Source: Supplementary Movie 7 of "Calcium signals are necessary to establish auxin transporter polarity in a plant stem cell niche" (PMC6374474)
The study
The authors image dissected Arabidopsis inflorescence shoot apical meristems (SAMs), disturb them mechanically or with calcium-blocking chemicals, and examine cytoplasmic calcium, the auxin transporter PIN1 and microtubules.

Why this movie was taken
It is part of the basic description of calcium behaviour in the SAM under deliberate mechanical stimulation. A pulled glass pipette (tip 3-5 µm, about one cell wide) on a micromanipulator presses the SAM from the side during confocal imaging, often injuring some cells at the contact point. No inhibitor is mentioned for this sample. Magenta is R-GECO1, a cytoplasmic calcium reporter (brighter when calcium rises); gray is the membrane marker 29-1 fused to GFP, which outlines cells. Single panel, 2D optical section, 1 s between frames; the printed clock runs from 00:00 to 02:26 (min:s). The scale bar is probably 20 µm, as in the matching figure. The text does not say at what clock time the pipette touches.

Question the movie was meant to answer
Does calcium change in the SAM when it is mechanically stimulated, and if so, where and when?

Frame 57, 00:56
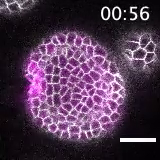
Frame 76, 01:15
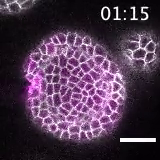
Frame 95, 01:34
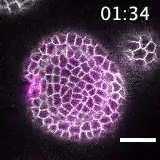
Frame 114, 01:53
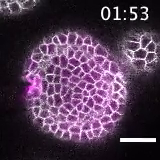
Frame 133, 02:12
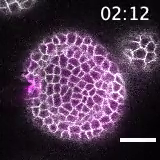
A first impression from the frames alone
A one-minute wave leaves a lasting calcium asymmetry that is reversed relative to the wave's amplitude. Away from the bright contact core, cells near the pipette rose most and then became the lowest. Cells on the far side rose least but keep nearly all of their rise, at about twice resting signal, to 02:25. The edge between low files and raised centre is fairly sharp at cell borders in late frames. So near cells make a pulse and far cells a plateau. Inference: a strong rise may engage calcium-activated pumps that a weak rise does not, or a long-lived trigger remains on the far side. PIN1 polarity is known to be studied here as a calcium-linked output, so a minutes-long asymmetry across the dome could give tissue a directional cue, but that link is a guess.

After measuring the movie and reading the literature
Far-side plant cells stay lit after a prod
After a glass needle pushed one side of a single plant shoot tip, calcium-reporter signal near the needle flared and fell most of the way back, while all 45 measured far-side cells, which mostly flared less, stayed at two or more times their resting signal to the end of the two-minute movie.

Tests not available: a second pressing movie, hold versus release of the pipette, a ratiometric sensor, or pump inhibition. Cause is therefore open. Tests that came out against the reading: no twofold plateau in Movie 9 and no reversal in Movie 8.

Pressing a shoot meristem with a pipette sends a calcium wave across the dome. In this one meristem the late pattern is real. All 43 cells 60-90 px from contact ended at twice rest or more, and 36 at 2.5 times or more; of 21 cells just outside the bright core, 8 reached twice and none 2.5 times. In 96% of far-near pairs the far cell ended brighter, and in 98% it had peaked lower. The far level is steady from 60 to 146 s, and the gradient appears in both halves of the dome.

The description needs narrowing. Only 9 of 43 far cells kept more than 80% of their rise. Among the 45 cells at 60 px and beyond, late level did not depend on peak (rho -0.14). So this is not an amplitude-graded switch across the tissue. It is a common residual over most of the dome, with a low zone where the paper's dark crescent opened. The border is graded. Near cells do not fall below rest, and a neighbouring bud rose too, most of its cells about 1.4-1.5 times, so the true far excess may be smaller.

Tilt at contact and blue-light activation of R-GECO1 do not match the timing: far cells stayed flat until the wave came. Bleaching does not order the cells correctly, but clipped peaks and the Movie 9 near-side drop leave it open.

Movie 9, after withdrawal, shows the gradient direction only, with far cells nearly back to start. Movie 8 ends with inner zones still raised. Movies 10-12 cannot test it. A still of another pressed meristem, Supp. Fig. 9h at 01:06, shows a similar near-dark, far-bright pattern by eye.

The paper shows the asymmetry in Fig. 3f without comment and plots a residual mean of about one fold in Supp. Fig. 7e. Its mock traces disagree: about 0.55 in one set and zero in another. A lasting residual is thus not a constant result of pressing. Residual wound calcium is known in roots, with the opposite spatial order.

Verdict: a real spatial pattern in one meristem, partly shown in the paper, with untested cause and no evidence on PIN1. Next step: distance-resolved late levels in the paper's other pressing recordings.

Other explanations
1. Spontaneous slow oscillation, or prior activity, raising the far side (about 15%). For: oscillations last >10 min, amplitude about 0.5; the plateau varies between data sets. Against: far cells are flat until the wave, and the plateau follows it without a gap.

2. Bleaching of strongly excited near cells (about 10%). Against: dose does not order late levels (42-50 px dose 8693 ends at 50; 30-42 px dose 7954 ends at 40; 12-20 px dose 11800 ends at 52), and far cells emit about 4200 units from 60 to 146 s with no loss. For: clipping hides near dose, and Movie 9 near cells fall below start, as bleaching would give. Not excluded.

3. Tilt or focus (about 10%). For: 9 px shift at contact. Against: far signal is flat through it. No z-stack, so slow tilt is not excluded.

4. R-GECO1 photoactivation by the 488 nm line (about 4%). Real, but its half-life is under 1 s; far cells stay flat until the wave.

5. Cytosolic pH or reporter nonlinearity (about 11%). Not testable here.

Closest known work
Nearest, opened: PMC6374474 (the source). Same wave, crescent and residual mean; the asymmetry is visible in Fig. 3f and Supp. Fig. 9h. What is left as new is only the cell-by-cell late map and the near/far reversal, in one SAM.

PMC12187931 (opened, passages): roots; calcium after nematode invasion settles 'at a slightly elevated state'; its discussion says wound calcium is highest and longest closest to the wound. Same residual, opposite spatial order.

PMC3586699 (opened, passages): R-GECO1 photoactivation and bleaching; used as a rival.

PMC4980486 (opened by keyword, no match): slow injury waves in fly discs; no late-level comparison established.

Abstract openings only: PMC10286661 (biphasic ATP signature in roots), PMC9586480, PMC5317010.

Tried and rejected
Amplitude-graded plateau: not found among the 45 far cells (rho -0.14). Sustained pressing as the cause of the plateau: weakened by the BAPTA mock returning to zero. Bleaching as the whole account: dose does not order late levels. Blue-light activation: wrong timing. Contact shift: far level flat across it. Sharp border: average neighbour steps of 4-6 units over several files. Uneven resting reporter: resting map nearly flat and slightly opposite. Near undershoot: 0 of 21 cells here, though in Movie 9 near cells drop below their start. Bud as a pure laser control: it rises in a small step at 20-40 s and may receive the wave, as neighbouring organs do in Movie 8.

